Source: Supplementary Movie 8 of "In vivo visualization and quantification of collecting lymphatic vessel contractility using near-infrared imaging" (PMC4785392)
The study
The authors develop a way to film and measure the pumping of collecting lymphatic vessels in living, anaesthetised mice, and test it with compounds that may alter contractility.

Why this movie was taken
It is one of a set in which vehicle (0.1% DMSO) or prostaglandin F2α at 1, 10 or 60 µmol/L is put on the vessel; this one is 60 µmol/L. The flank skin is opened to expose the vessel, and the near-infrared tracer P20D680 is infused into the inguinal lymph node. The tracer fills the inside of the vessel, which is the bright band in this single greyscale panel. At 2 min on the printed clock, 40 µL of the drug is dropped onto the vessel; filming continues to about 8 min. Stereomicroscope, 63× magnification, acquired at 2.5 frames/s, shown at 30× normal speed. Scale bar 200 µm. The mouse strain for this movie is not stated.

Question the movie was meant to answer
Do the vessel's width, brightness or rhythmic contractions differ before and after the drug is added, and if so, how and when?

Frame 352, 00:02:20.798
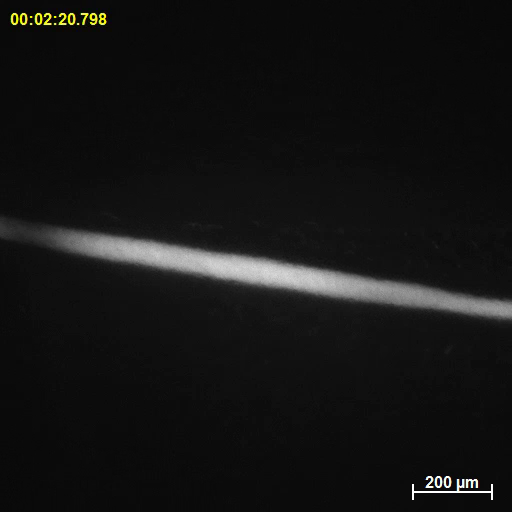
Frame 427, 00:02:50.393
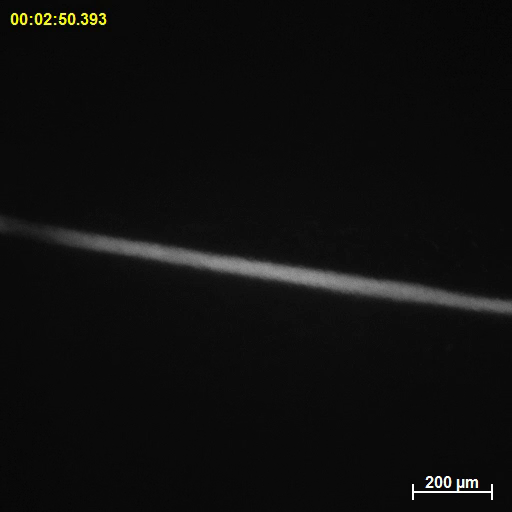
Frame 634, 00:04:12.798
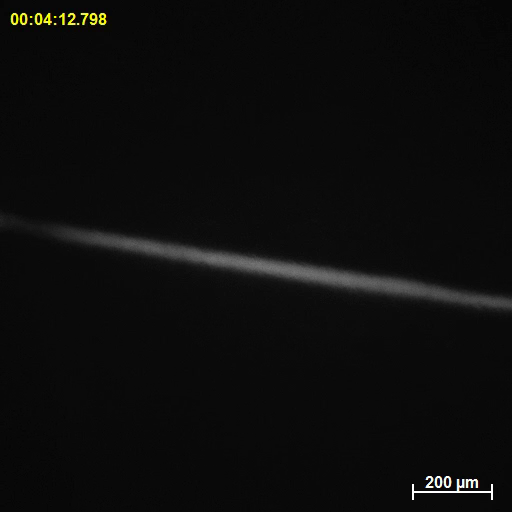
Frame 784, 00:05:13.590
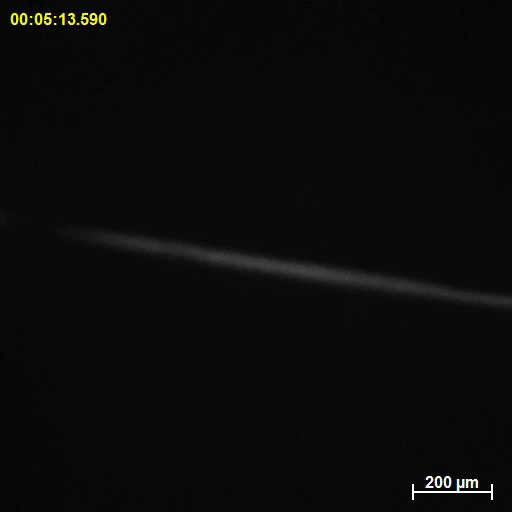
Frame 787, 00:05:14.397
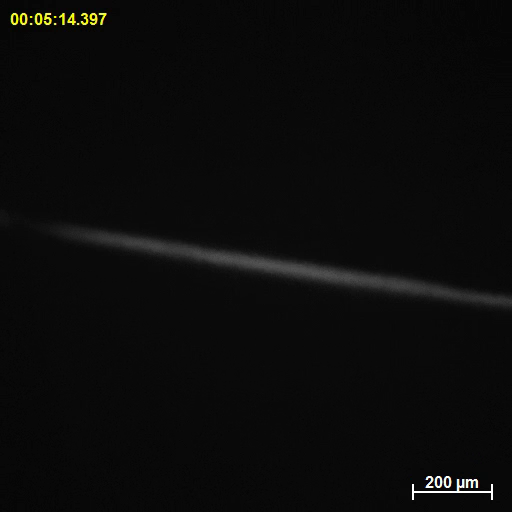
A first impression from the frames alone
The tracer-width relation reverses: undrugged squeezes brighten the lumen, constricted pulses brighten as it fills. Frames and notes: before the drug, tracer rises late in each narrowing and peaks as refilling begins. Under PGF2α it brightens while width is steady or increasing and fades as the segment slims (5:30, 5:46, 5:54-5:57). A brightness trace would still count beats, but they may no longer be contractions of this wall. Inference: the clamped segment may act as a stiff conduit filled by a neighbour that still pumps, or local strokes may be too small to resolve. This matters because the method infers contractility from such signals.

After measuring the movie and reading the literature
Brightness and width change step after drug
In one mouse lymph vessel, the stretch that brightened while it was narrow before a high dose of PGF2α later brightened while it widened, but the rest of the vessel already did so before the drug, other vessels did not share the pattern, and the cause is untested.

What cannot be settled comes first. Whether the wall of this segment still contracts after the drug needs a muscle calcium or wall reporter and a view of the neighbouring segments; neither exists for this movie. A waveform test run as a substitute came out against a simple reading.

What is seen is a local change. Before the drug, x100-250 brighten while narrow: 9 of 10 beats at x200, 8 of 10 at x250. Narrowing reaches 15-18% at x100-200 and brightness peaks 1.2-1.6 s later as the lumen re-widens. The right side, x300-450, was already in phase (0-1 of 10 beats antiphase), and x100 remained antiphase in 8 of 9 beats at 260-365 s. Mid-vessel flips: x200 is antiphase in 2 of 9 beats at 175-260 s and 0 of 9 at 260-365 s. The later in-phase relation passes a shift null and is not produced by a constant-width synthetic vessel; the early x200 relations, before drug and at 175-260 s, do not pass that null. The reversal also concerns peak brightness: total tracer was weakly in phase or flat before the drug.

The conduit idea remains possible. The fast-narrow, slow-refill waveform disappears at x200-300, and narrowing at x200 falls to about zero at 260-365 s. But 6-9% narrowing persists to 260 s, a few per cent is present again after 374 s, and the boundary between the two patterns does not retreat steadily. Most important, a fast-squeezing wall is antiphase in only 3 of 18, 1 of 17 and 0 of 11 site-windows in the DMSO, 1 µM and 10 µM movies, against 12 of 12 in Movie 9. An in-phase pulse therefore does not show that a wall is passive.

Nor does the drug explain it in general. Vehicle alone weakly shifts the sign at 3 of 8 sites, the 10 µM vessel is in phase throughout, and the quiescent vessel at 60 µM is strongly antiphase.

The paper plots this movie's brightness but not its width and reports a 0.90 correlation between the two. Its supplement calls the relation direct. The nearest other paper opened models neighbouring lymphangions contracting at different times. What is left is a modest caution from one vessel: brightness counts pulses, but its relation to width varies with site and state, so it does not identify the wall that contracted.

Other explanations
1. The same wall keeps contracting weakly and the signal becomes the paper's ordinary volume signal: narrower means dimmer (about 35%). For: 10 µM movie, active narrowing with r about +0.95; residual narrowing here; the sign does not mark squeezing in three of four other movies. Against: loss of the fast-narrow, slow-refill waveform at x200-300 after 260 s.
2. Changed tracer supply: before the drug each beat brings richer tracer that masks the volume loss; later it does not (about 10%). For: tracer per width squared rises most at left pre-drug sites; vehicle alone shifts the sign weakly. Against: the same index still rises with each beat after drug at most sites, though it is less reliable in a narrow blurred lumen.
3. Blur, focus or edge-finding artefact (about 7%). For: lumen only 12-15 px wide, focus step near 368 s. Against: synthetic test, three thresholds, effect precedes the focus step.
4. A general conduit switch caused by high-dose PGF2α (about 3%). Against: Movie 9 at the same dose is antiphase with fast narrowing, and the GFP wall at 60 µM keeps large oscillations, SD 2.8-3.7 px against 1.6-2.4 px before.

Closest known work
PMC4785392 (source; opened). Same: this movie, its brightness trace, and the claim that brightness follows diameter. Differs: no width trace for this movie, no comparison between sites, no phase before and after drug.
PMC10692214 (opened, selected passages). Same: it models contraction spread over three lymphangions and cites data that one can contract while its neighbour is in diastole. Differs: a computational model, no tracer, no PGF2α. It lists Quick 2009 on pump-conduit duality; I saw only that reference and did not find the paper.
PMC6456495, PMC3978029, PMC3744037: not opened, search openings only.
What is left as new: a count, in one vessel, showing that the width-brightness sign varies along one stretch and changes at its middle after constriction.

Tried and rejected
Using the sign as a marker of squeezing: works in this movie (7 of 7 and 23 of 23) and Movie 9 (12 of 12) but fails in DMSO (3 of 18), 1 µM (1 of 17) and 10 µM (0 of 11). Steady leftward retreat of the boundary: rejected, it disappears at 138-172 s and returns. Wave direction: unresolved at 0.8 s sampling. ROI-mean brightness as in the paper: pre-drug r with width only +0.03 to +0.46 at x100-300, weak rather than reversed, and +0.75/+0.84 at x350/x400; integrated tracer likewise 0.00 to +0.45 at x100-300. So the pre-drug antiphase is a property of peak brightness and is not seen in the total signal. Black-level clipping: rejected, background stays at 9-10 grey levels.

